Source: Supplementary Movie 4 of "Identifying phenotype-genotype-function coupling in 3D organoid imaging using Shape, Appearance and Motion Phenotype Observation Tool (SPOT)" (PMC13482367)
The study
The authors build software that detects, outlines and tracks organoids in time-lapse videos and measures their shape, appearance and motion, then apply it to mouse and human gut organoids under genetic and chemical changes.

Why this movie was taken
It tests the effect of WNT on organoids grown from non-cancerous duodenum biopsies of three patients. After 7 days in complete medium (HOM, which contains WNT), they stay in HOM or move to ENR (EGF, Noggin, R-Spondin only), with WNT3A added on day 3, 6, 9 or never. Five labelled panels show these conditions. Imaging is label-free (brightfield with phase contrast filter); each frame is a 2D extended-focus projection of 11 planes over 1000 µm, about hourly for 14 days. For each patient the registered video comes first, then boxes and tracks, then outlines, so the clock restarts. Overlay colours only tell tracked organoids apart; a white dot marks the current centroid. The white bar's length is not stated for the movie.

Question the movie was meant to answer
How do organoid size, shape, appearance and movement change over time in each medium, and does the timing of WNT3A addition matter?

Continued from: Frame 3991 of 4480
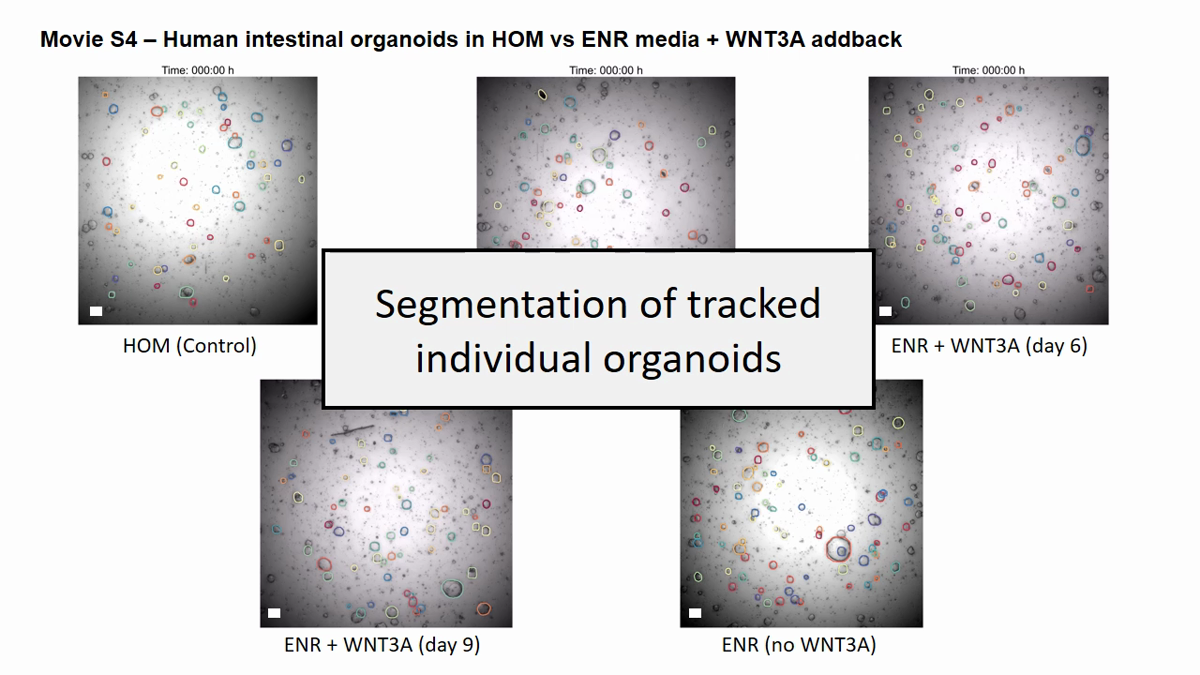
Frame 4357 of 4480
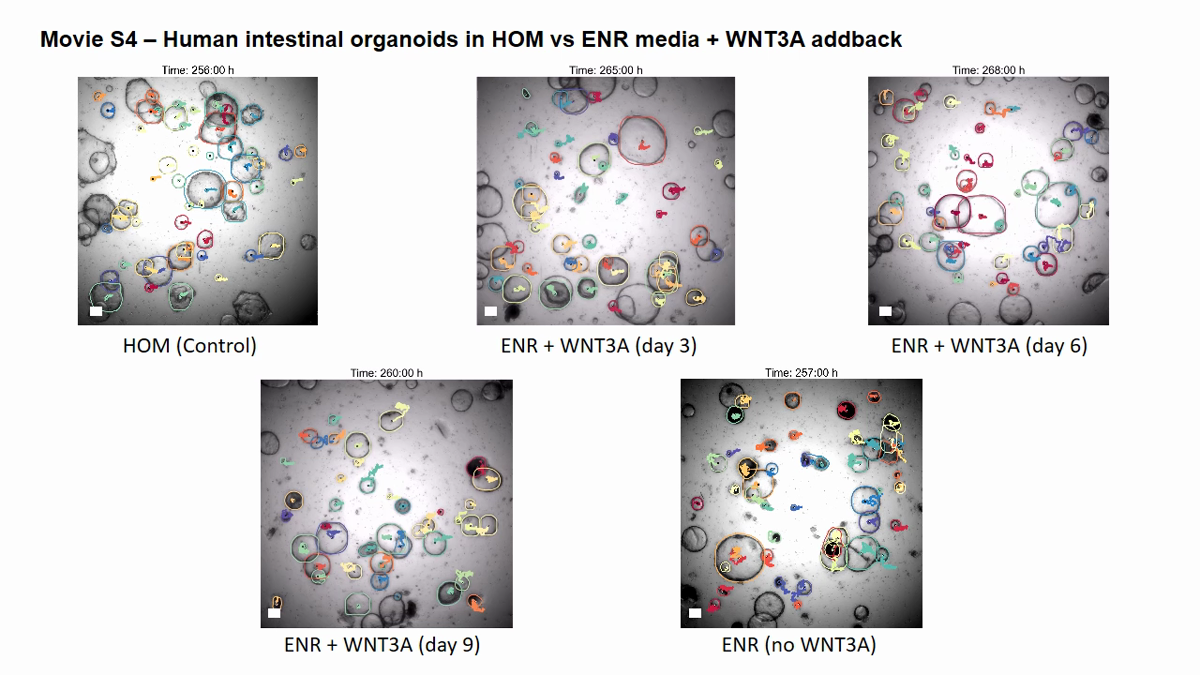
Patient 3's epithelia grow unevenly within each well, and the outlines now tie roughness to loss of volume. In HOM, contours widen overall, though several are already lobed well before 200 h. The large central cyst repeatedly narrows and roughens, near 205, 227 and 266 h, and re-expands in between. This fits fluid loss that leaves excess wall to fold, so partial deflation explains some of the roughness in this uncrowded well; organoids that stay lobed need another cause, such as differentiation.

In the day 3 well, one cyst widens steadily from 112 to 265 h while small neighbours barely grow, so shared WNT3A does not equalise their capacity to divide or secrete. Near that well's edge, a large clear cyst at 218 h gives way to a smaller, greyer one by 265 h, probably a leak.

Two day 6 cysts, small and grey before WNT3A, stay small to 163 h, then clear and enlarge until they press together by 268 h, consistent with delayed growth after WNT3A.

Without WNT3A, a dark body occupies the place of the initially largest cyst by 107 h and remains at 257 h, while the small clear cysts beside it widen and come to touch or overlap it.

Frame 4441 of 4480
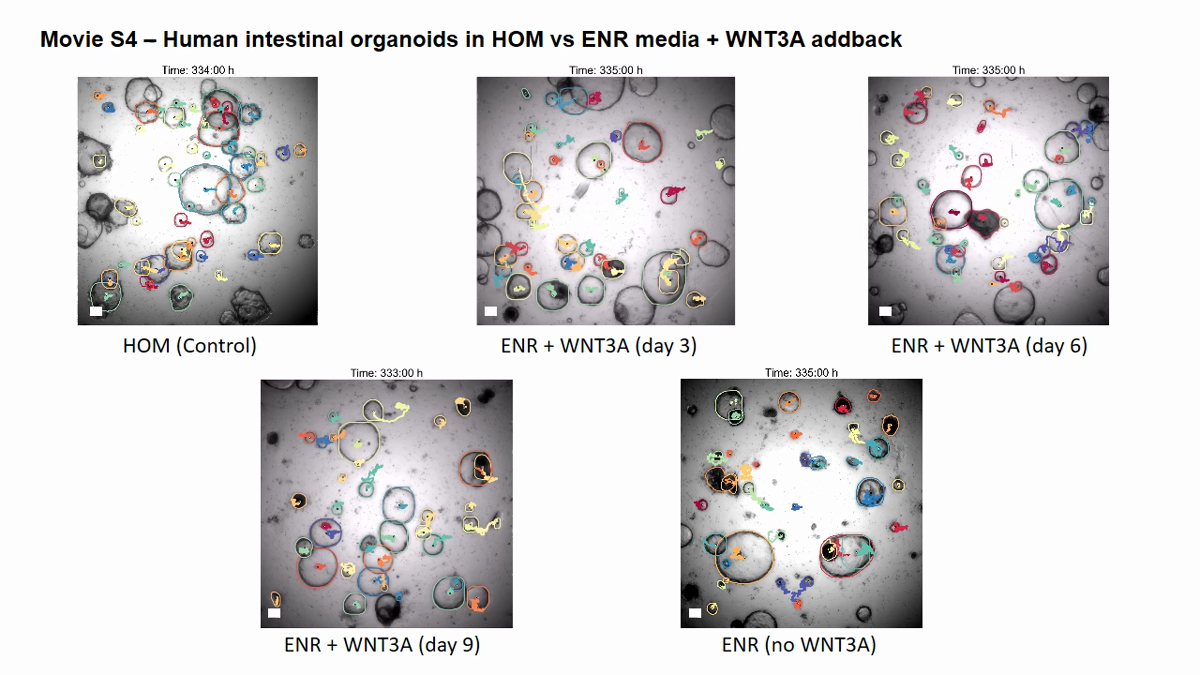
Patient 3's living lumens keep joining and leaking around bodies that stay dark. Without WNT3A, a black body lies between two clear cysts at about 251 h; by 268 h one tall contour holds all three, by 274 h the wide clear cyst surrounds the body, and by 329 h it shares an outline with a further neighbour. Those clear cysts grew from small epithelia already beside the body at 0 h, so fusion of living neighbours around a dead-looking remnant, or overlap in the projection, explains the dark core better than revival of its own cells. A second black ball likewise stays black beside a cyst that was already a separate clear neighbour by about 142 h, and which dips and widens again by 335 h.

Nearby, two clear cysts share a septum at 296 h and one outline at 302 h, consistent with fusion; in other organoids touching walls open and the lumens merge (PMC7903752). The joined cyst then shrinks and darkens by 335 h. Another clear cyst collapses into an opaque clump between about 274 and 287 h. Withdrawal thus leaves living and failing epithelium side by side.

A grey day 3 cyst also expands and clears by 335 h, so refilling is not specific to WNT loss.

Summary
These duodenal organoids are closed epithelia. Known biology suggests that WNT sustains the dividing cells that renew the wall, while ion and fluid secretion inflates the lumen. The notes follow Patients 2 and 3; Patient 1's recording, earlier in the file, serves as a third comparison. All three begin as mostly small round cysts at 0 h.

Patient 2's HOM cysts enlarged by about 43 h, then many turned opaque together between about 201 and 222 h. In ENR, organoids stayed small and darkened gradually from about day 3. WNT3A on day 3 halted the darkening, and cysts widened from about 116 to 129 h and stayed inflated to 335 h. Without WNT3A, clumps appeared by about 164 to 209 h and condensed into ragged masses.

Patient 3's sparser epithelium tolerated withdrawal better. Some cysts without WNT3A were compact and black by 103 to 157 h and stayed so, while others kept inflating. Several leaked and refilled, joined or collapsed. Because leaking cysts darken and clear again, and some grey cysts recover, darkness alone does not mark death.

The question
Largely answered in appearance. In Patient 2, timing matters: day 3 WNT3A preserves many round, clear cysts, days 6 and 9 leave mixtures of cysts and clumps, and no WNT3A leaves mostly opaque aggregates, with long tracks as organoids gather (frames 1819, 2335, 2995). Patient 1 shows the same order (frames 33 to 473). In Patient 3, all three additions end with many smooth cysts, the no-WNT well is mixed, and HOM is rough and lobed; most tracks stay short (frames 3409, 3499, 3865, 4441).

Late WNT3A can be followed by recovery of individual dark organoids. Three in Patient 3's day 6 well, dark or grey at 138 h, begin to clear within about a day and widen two- to threefold by 228 h; a day 9 ball, dark to 236 h, clears and doubles in width by about 300 h. Isolated Patient 2 day 9 bodies widen about 30% after about 290 h. However, some day 9 cysts widened before addition and one grey no-WNT cyst cleared by itself, and with one well per condition per donor and no viability or division marker, the share due to WNT3A is uncertain.

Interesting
Patient 3's largest no-WNT cyst collapsed and refilled at least three times, with deep dips near 246, 276 and 312 h and a shallow one near 330 h. A HOM cyst also cycles from about 205 h, so leaking does not require WNT loss. Steady secretion probably raises pressure until the wall leaks and reseals, as in other organoids (PMC7903752). I am fairly confident. Luminal dextran, faster imaging and CFTR inhibition with forskolin controls would test it.

HOM epithelium can fail despite continuous WNT, and sooner where it is denser: from the crowded middle at about 104 to 131 h in Patient 1, at 201 to 222 h in Patient 2, and without mass collapse in sparse Patient 3. This fits nutrient or waste limits, but donor and density change together, so my confidence is moderate. Matched seeding, earlier passaging and more frequent feeding would test it. Patient 3's rough HOM walls are a separate puzzle; deflation, differentiation or another medium component could explain them, and medium swaps with Ki67, OLFM4 and differentiation markers would help.

Patient 2's failing organoids condensed collectively, while Patient 3's mostly failed in place. Surviving cells may contract, or matrix may soften; Patient 2's denser culture is a confounder. My confidence is low to moderate. Bead-labelled matrix, blebbistatin and live/dead dyes would separate these.

